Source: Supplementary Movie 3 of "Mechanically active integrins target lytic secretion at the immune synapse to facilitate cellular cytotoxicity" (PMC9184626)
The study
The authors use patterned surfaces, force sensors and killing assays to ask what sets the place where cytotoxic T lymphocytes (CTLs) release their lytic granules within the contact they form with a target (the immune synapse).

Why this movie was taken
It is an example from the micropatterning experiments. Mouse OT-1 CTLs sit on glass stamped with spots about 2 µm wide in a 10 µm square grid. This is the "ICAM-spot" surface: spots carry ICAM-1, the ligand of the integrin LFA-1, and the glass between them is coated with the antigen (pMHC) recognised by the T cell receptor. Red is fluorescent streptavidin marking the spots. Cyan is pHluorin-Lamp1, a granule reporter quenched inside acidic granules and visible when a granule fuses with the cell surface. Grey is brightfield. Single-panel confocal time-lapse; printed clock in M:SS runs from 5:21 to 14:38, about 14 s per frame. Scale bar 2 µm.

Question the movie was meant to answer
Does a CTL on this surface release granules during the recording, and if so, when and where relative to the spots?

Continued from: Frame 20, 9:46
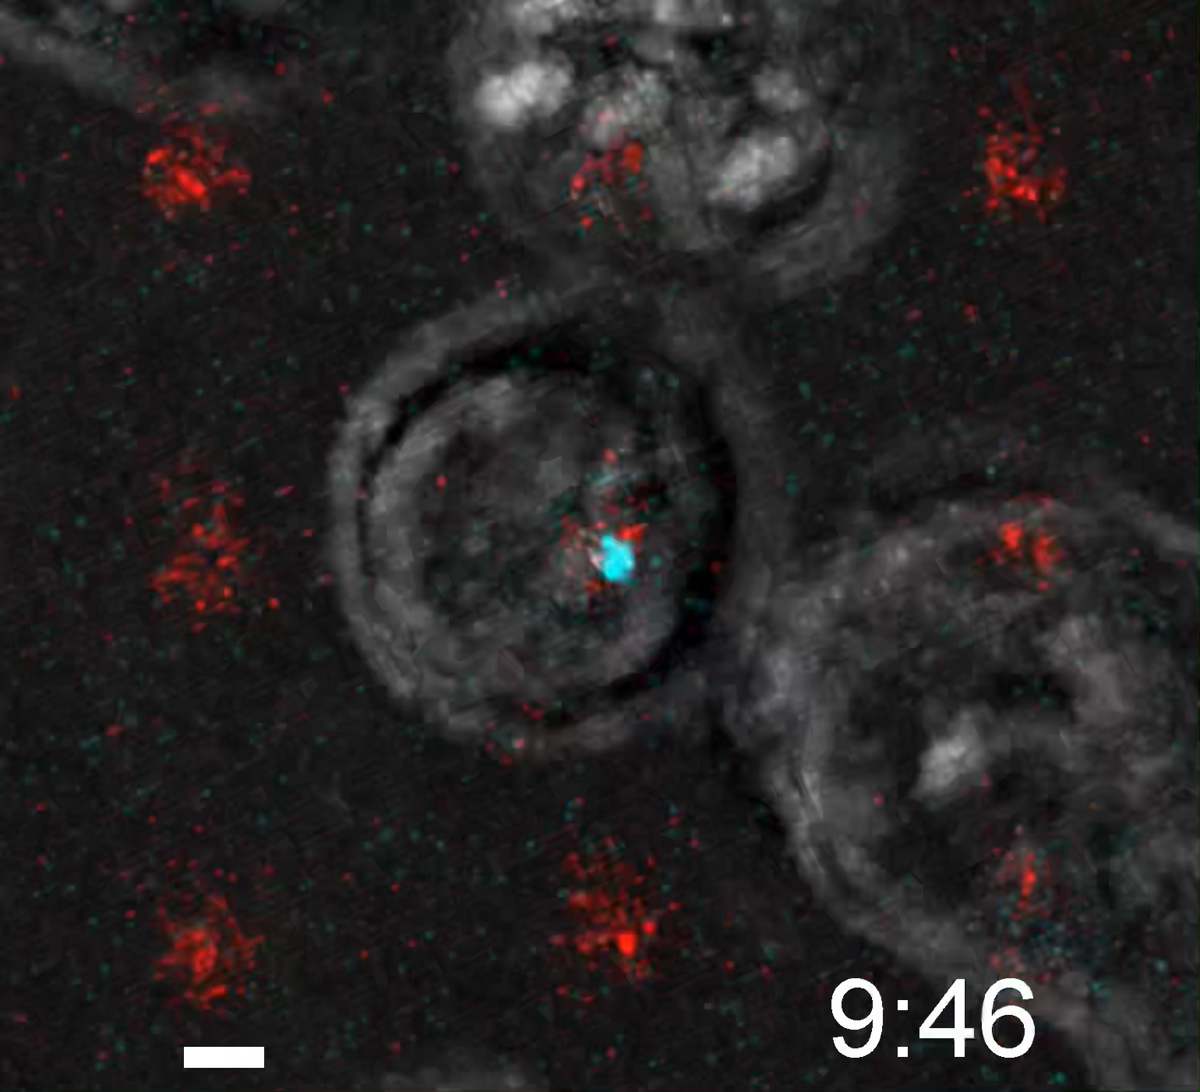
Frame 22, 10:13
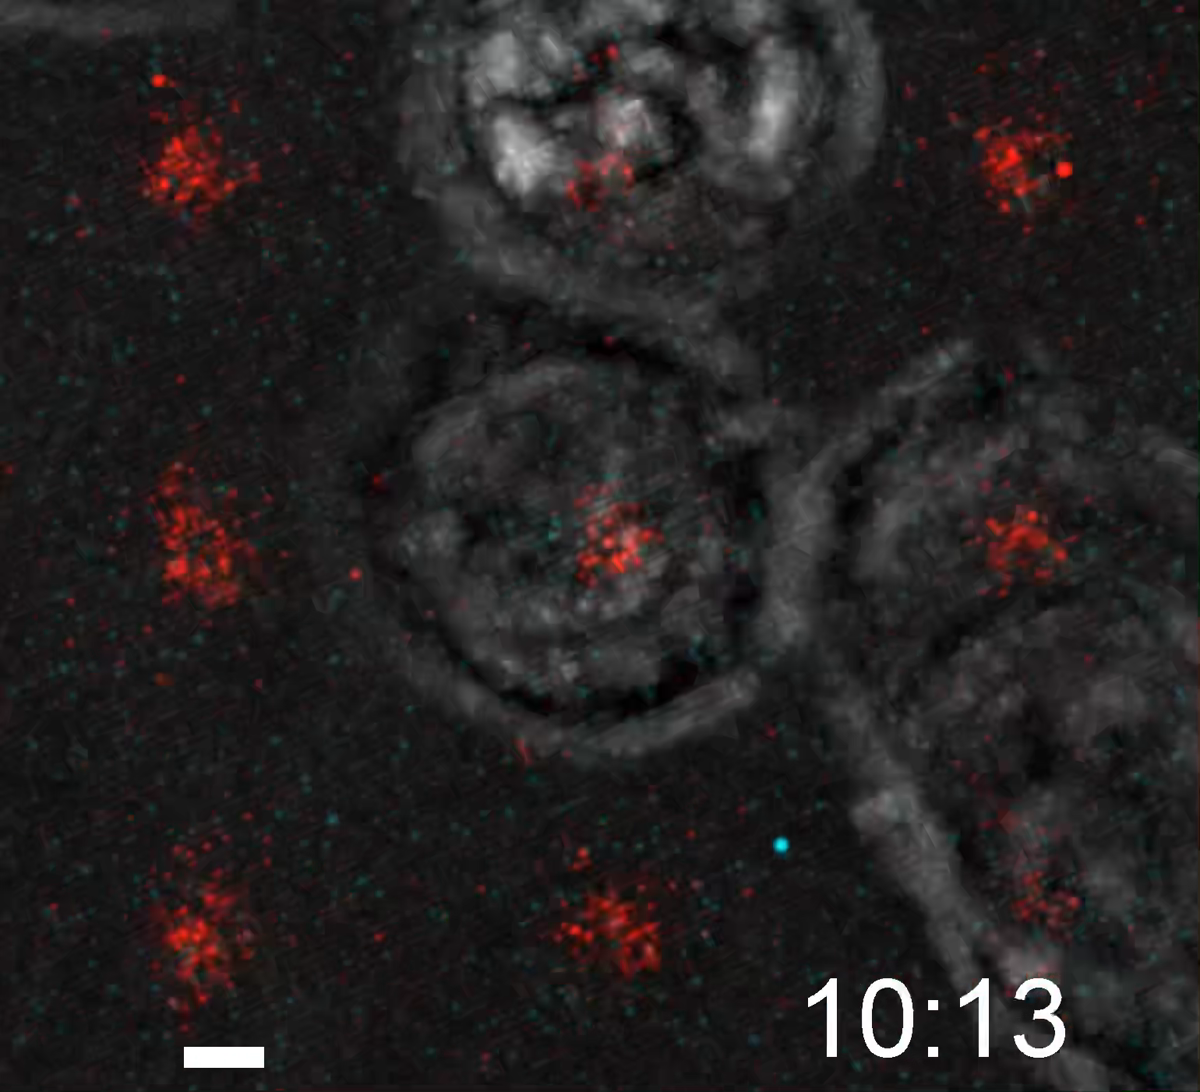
The left CTL has finished this burst, and no second one follows on its ICAM-1 spot. The intense pHluorin-Lamp1 patch is gone by 9:59, so the signal lasted under about 28 s. Its loss fits Lamp1 diffusing into the plasma membrane after full fusion; pore closure and re-acidification, or rapid retrieval, would look the same. The contact does not go fully dark, however: a faint haze stays just beside the spot, toward the cell's centre, at four to five times the level over bare glass. That fits some Lamp1 lingering in or under the contact membrane. The cell keeps the spot beneath it, and its body shifts about 1 µm to bring the spot nearer its middle. Adhesion, probably through LFA-1, therefore outlasts secretion.

A bright pHluorin-Lamp1 point at 10:13 lies on bare glass about 8 µm from the fusion site and outside every visible cell outline. At about 0.3 µm it is far smaller than the fusion patch. It could be a shed membrane fragment or detector noise, and is not evidence of off-spot fusion.

The right-hand CTL pushes its upper lobe forward 3-4 µm, mostly by 9:59, beyond the island next to the left CTL's, then pulls in its lower flank by 2-3 µm. The upper CTL spreads toward the left CTL. Both cover ICAM-1 without detectable release.

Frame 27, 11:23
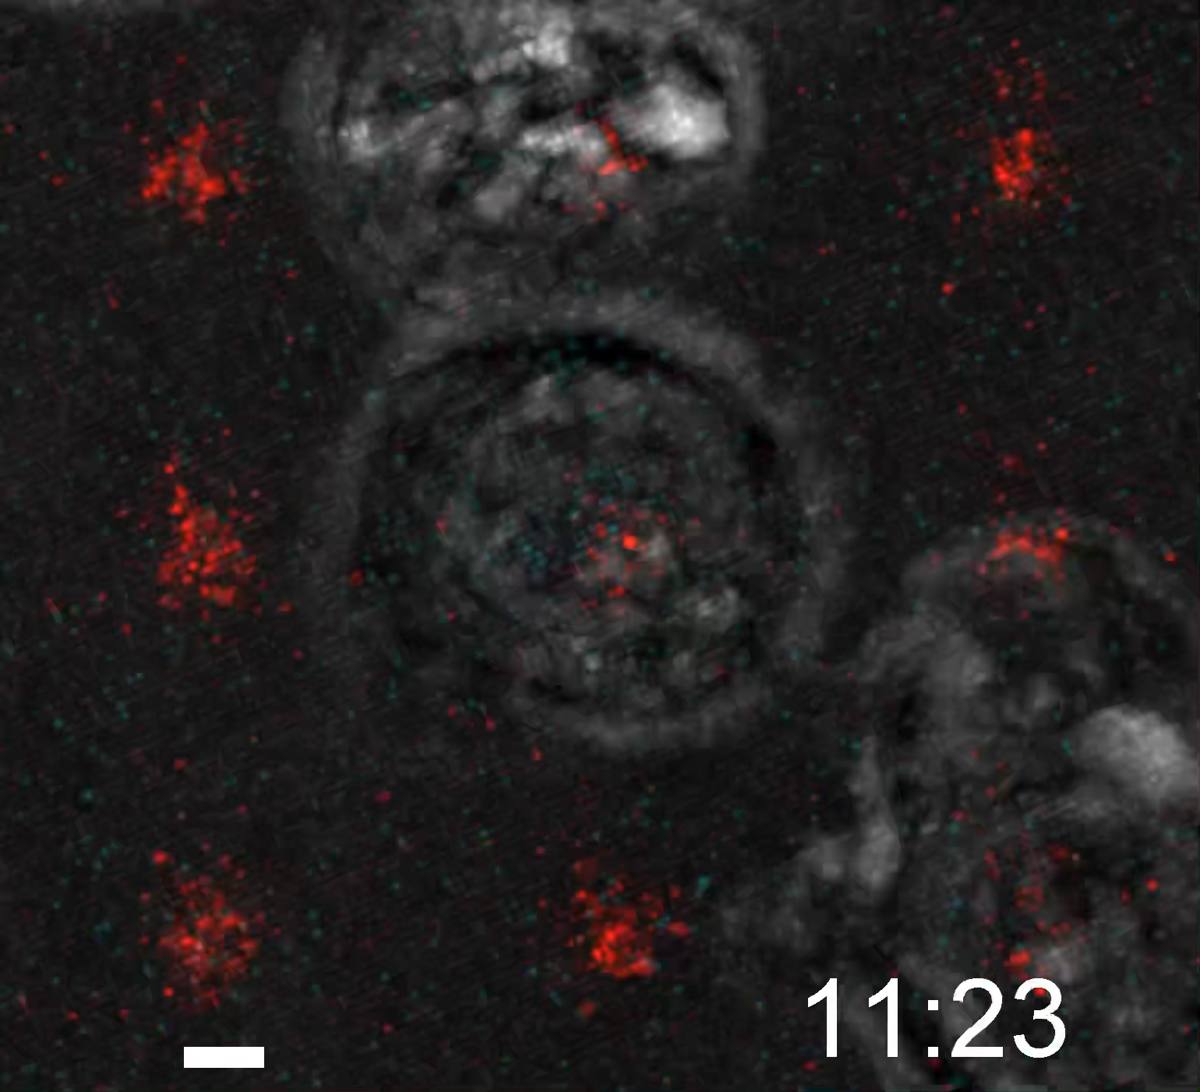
The left CTL has settled into the steadiest contact in this movie, and its contact membrane is gaining reporter. For 70 s it stays round over its ICAM-1 spot, its rim widening from about 10-11 to 12 µm with little net drift. This fits a stable synapse with TCR slowing the cell and LFA-1 holding it, though neither is labelled. The weak pHluorin-Lamp1 haze is present in every frame from 10:27, about 1.5-2 µm from the spot's middle on the side facing the cell's centre. Locally it reaches seven to ten times the bare-glass level by 11:09-11:23. A single dispersing release should only fade, so this rise suggests small further fusions or Lamp1 gathering there, unless closer membrane contact or focus explains it. It lacks the abrupt intensity of 9:46, so I count no second burst.

The right-hand CTL instead detaches from this neighbour by 10:27 and at 10:41 reaches about 6 µm past the neighbouring spot in its own column. It then collapses back about 5 µm by 11:09, leaving a ragged lobe that rounds up at that spot's edge. The upper CTL slides about 3 µm while keeping its spot; small pHluorin-Lamp1 points among its vesicles at 10:55 and 11:09 are gone by 11:23. Neither shows clear fusion. The off-cell point vanished by 10:27, fitting noise or drifting debris.

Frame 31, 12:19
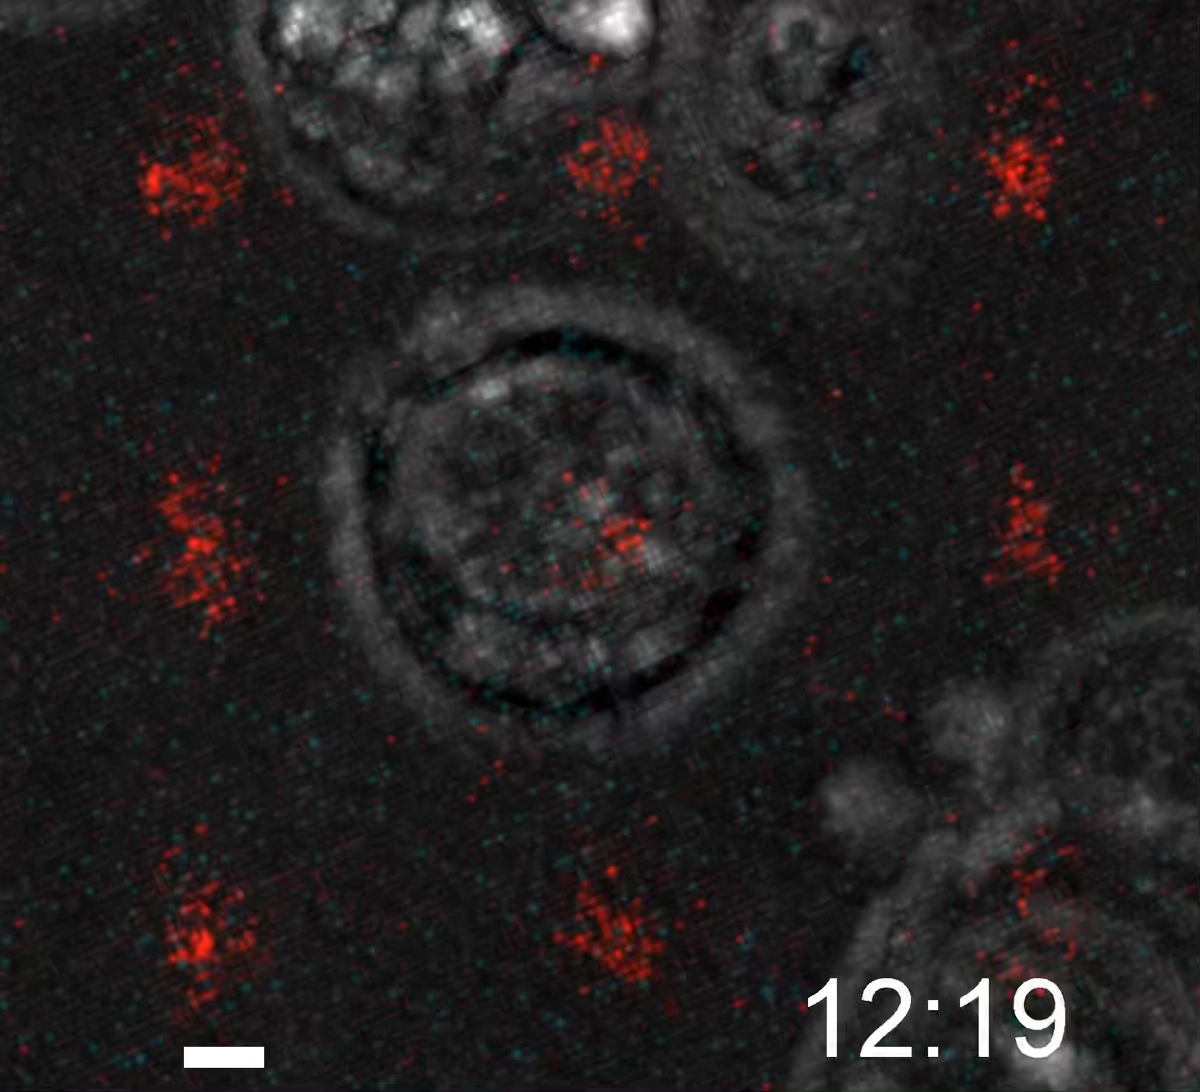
The left CTL keeps its stable contact on the ICAM-1 spot while its pHluorin-Lamp1 haze peaks and then subsides. The haze beside the spot, on the side facing the cell's centre, is strongest at 11:37, about ten times the bare-glass level, and has fallen to roughly a third of that by 12:19, when it barely exceeds background. With no sharp burst, this fits surface Lamp1 accumulating and then dispersing or being retrieved, but a cluster of small fusions cannot be excluded and focus could contribute. The right-hand CTL briefly presses on its flank at 11:37, making the outline angular. It then regains a smooth rim about 12 µm across and keeps the spot beneath it, as expected if LFA-1 and TCR still anchor it.

The right-hand CTL retracts about 2-3 µm, leaving the neighbouring spot in its column and separating from the left CTL. Two rounded knobs at its edge by 12:19 may be blebs or collapsed protrusions. The upper CTL slides 2-3 µm, bringing its spot to its margin, while a newcomer beside it spreads about 3 µm between spots after 12:05. None of them shows fusion.

A lone pHluorin-Lamp1 point off every cell at 11:37 disappears by 11:51, so it again looks like noise or debris.

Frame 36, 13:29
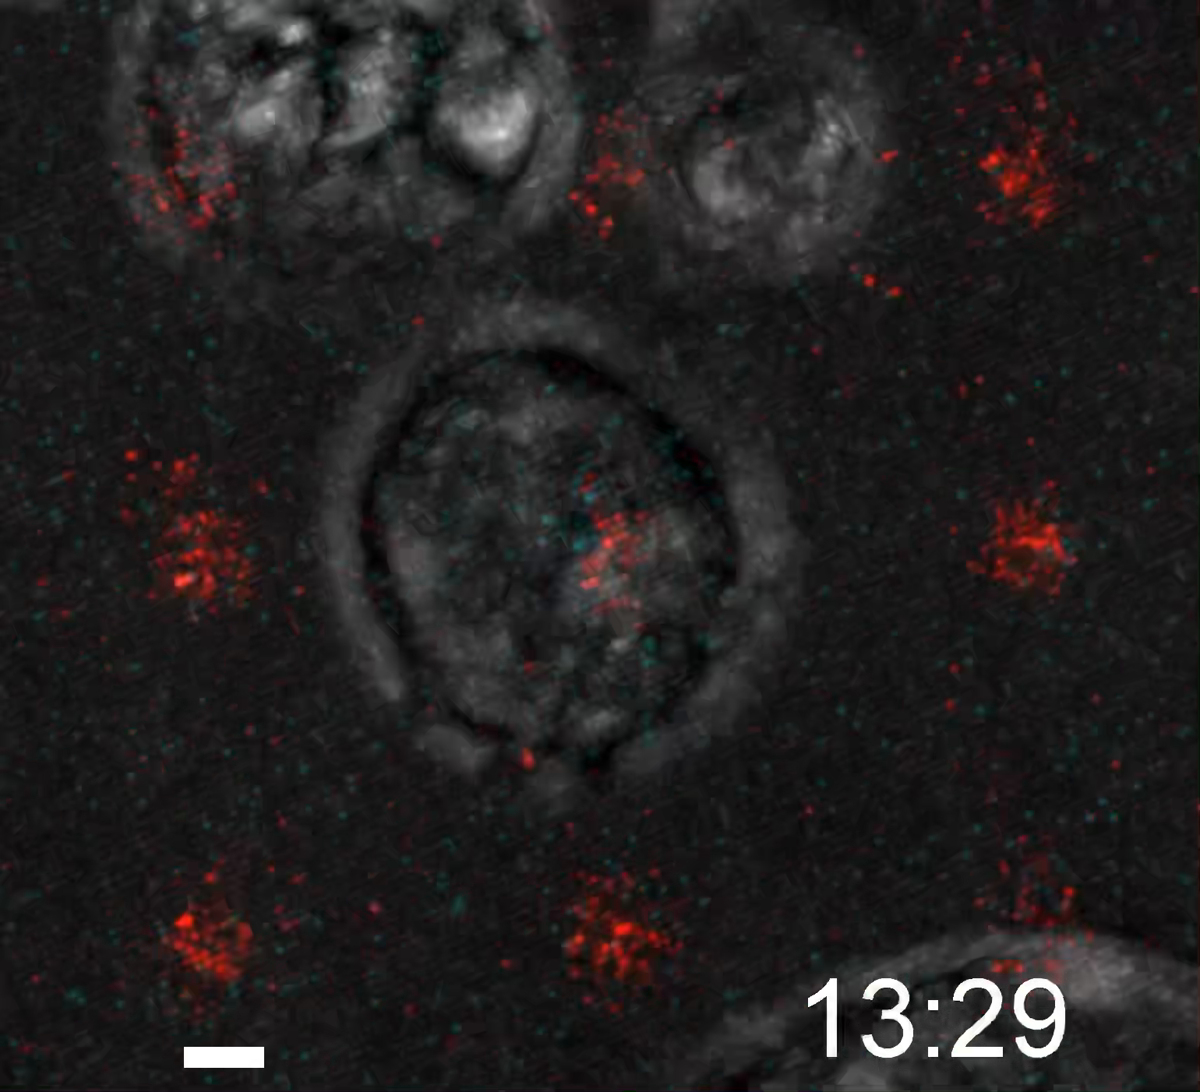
The left CTL holds its stable contact on the ICAM-1 spot, and its secretory behaviour is ambiguous rather than silent. Its weak pHluorin-Lamp1 haze never disappears: beside the spot it stays above bare glass in every frame, lowest at 12:33 and strongest at 12:47 and 13:29, still on the side facing the cell's centre. A sharp point at the spot's lower edge at 13:01 is less telling, because a brighter one lies off every cell in the same frame. The haze could be lasting surface Lamp1 or small fusions near the spot, but nothing matches the 9:46 burst. The cell's rim deforms by about 1 µm, with gaps along its lower edge by 13:29, so its margin stays active while probable LFA-1 anchorage persists.

The upper CTL shifts about 3 µm from its old spot onto the next. The newcomer advances to touch the left CTL at 13:01, then withdraws 2-3 µm. The right-hand CTL draws in its knobs by 13:15, favouring blebs or collapsed protrusions, and rounds up with its spot left at its margin. None of these shows clear fusion.

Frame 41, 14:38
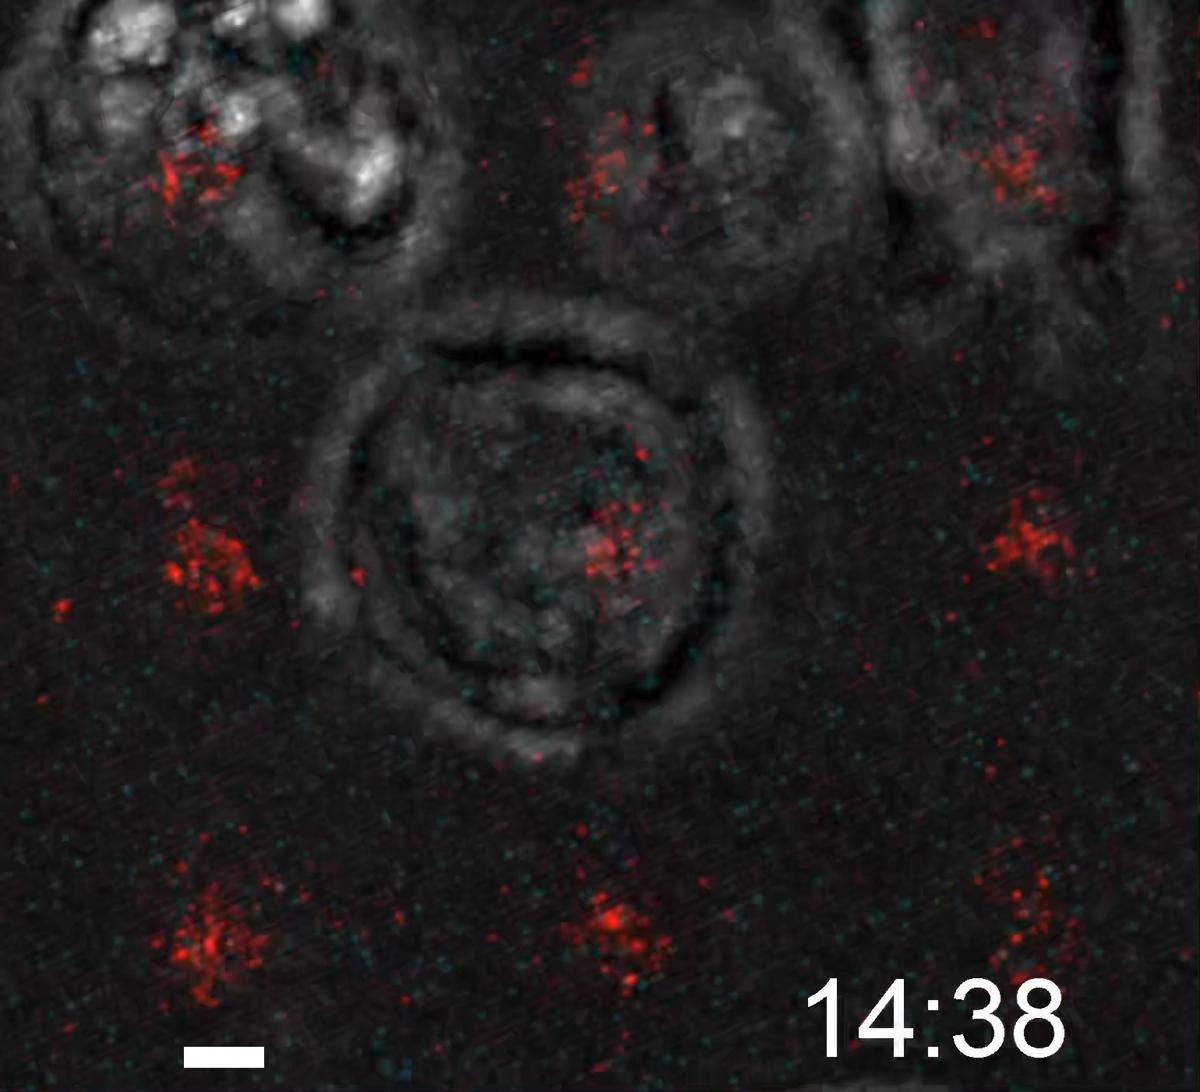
The left CTL ends the recording as the most stable cell here, still holding its contact on the ICAM-1 spot but without another convincing granule release. At 13:43 the pHluorin-Lamp1 signal sharpens to a compact point about 1.7 µm from the spot's middle and about as far from the cell's centre. This is the strongest signal on any cell since 9:46, yet about five times weaker in total. The point is gone by 13:57, while the haze around it persists, dips at 14:10 and remains above bare glass at 14:38. This could be small fusion or residual surface Lamp1. The gaps in the rim close by 14:10, and the cell drifts under 1 µm, as expected if LFA-1 and TCR still anchor it.

The upper CTL shifts about 3 µm, bringing its new spot well inside. Faint points among its vesicles at 13:57 vanish by 14:10. The right-hand CTL crawls almost out of view, while another cell enters over the upper-right spot.

Overall, the one clear release, at 9:46, came on ICAM-1 after crawling slowed. That fits integrin-licensed secretion, but one event cannot prove it. The weak later signal gathered just off the spot, toward the cell's centre, so it neither adds to nor clearly contradicts that reading.

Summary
CTLs kill by fusing lytic granules at a contact where the TCR reads antigen and LFA-1, pulled by actin, grips ICAM-1. Here antigen coats the glass and ICAM-1 is confined to spots. For the first four minutes or so, the CTLs mostly crawled, gaining and losing spots without clear fusion. The central CTL left one spot by 6:02, took another by 6:58 and was slipping off it at 7:40. The left CTL stretched over two spots at 6:30, reached the middle spot at 7:54, drew its rear off the old one by 9:04 and rounded up by 9:18. At 9:46 an intense pHluorin-Lamp1 patch appeared on its spot, absent at 9:32 and gone by 9:59, as expected when a granule opens, loses its acidity and Lamp1 disperses. The cell then held the spot until 14:38. A weak haze stayed beside the spot throughout, rising to a peak at 11:37 and then fluctuating, while its neighbours kept moving. LFA-1 probably anchored it, but integrin, actin and calcium were not labelled.

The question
Yes: one CTL clearly released granule contents, at clock 9:46, about four and a half minutes into the recording. Fusion overlapped an ICAM-1 spot, 0.5-0.7 µm from its middle and about 2 µm from the cell's centre. The frames at 9:32, 9:46 and 9:59 show it. I saw no convincing release over antigen-coated glass between spots. Brief candidates at 8:36 and 9:18 were over ten times weaker in total, and a point at 13:43 about five times weaker. The lasting haze from 9:59 onward was strongest about 1.5 µm off the spot, toward the cell's centre; it may be surface Lamp1 or small fusions and remains ambiguous. The movie answers when and where for this event, but only partly supports ICAM-1 setting the site. A 2 µm spot covers only about 3% of an 11 µm contact, yet this spot lay within 2 µm of the cell's centre, so chance is not excluded, and 14 s sampling may miss brief events.

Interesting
First, the secreting CTL rounded up and slowed before release, while migratory neighbours covering spots showed none. Arrest may be a precondition for fusion, or both may follow strong TCR signalling. Confidence is low, from one cell, because the neighbours may lack enough reporter: the right-hand CTL's signal never clearly exceeded bare glass after 9:46. They may also be unactivated: on another patterned surface in this study, with both ligands in the spots, many CTLs stayed low in calcium. Imaging calcium, centrosome and pHluorin-Lamp1 in many cells would give the order.

Second, this CTL kept its contact for almost five minutes afterwards without another clear burst. In other CTLs, about five granules fuse per cell on average and fusion ends although granules remain at the synapse [PMC4546685], so release may be restrained, not exhausted. The haze also rose for almost two minutes after the burst, which simple dispersal of one release does not predict, so small fusions, Lamp1 gathering or closer membrane contact are possible. The persistence and rise are clear, their cause is not. Faster TIRF imaging, with separately labelled granules, would distinguish these.

Third, the upper CTL kept large, prominent vesicles while sliding from spot to spot without clear release. It may be a poor secretor, stressed, or express little reporter, although faint points among its vesicles hint at some. The appearance is clear, the interpretation weak. Ammonium chloride would unmask reporter in acidic granules, and a viability dye would test health.

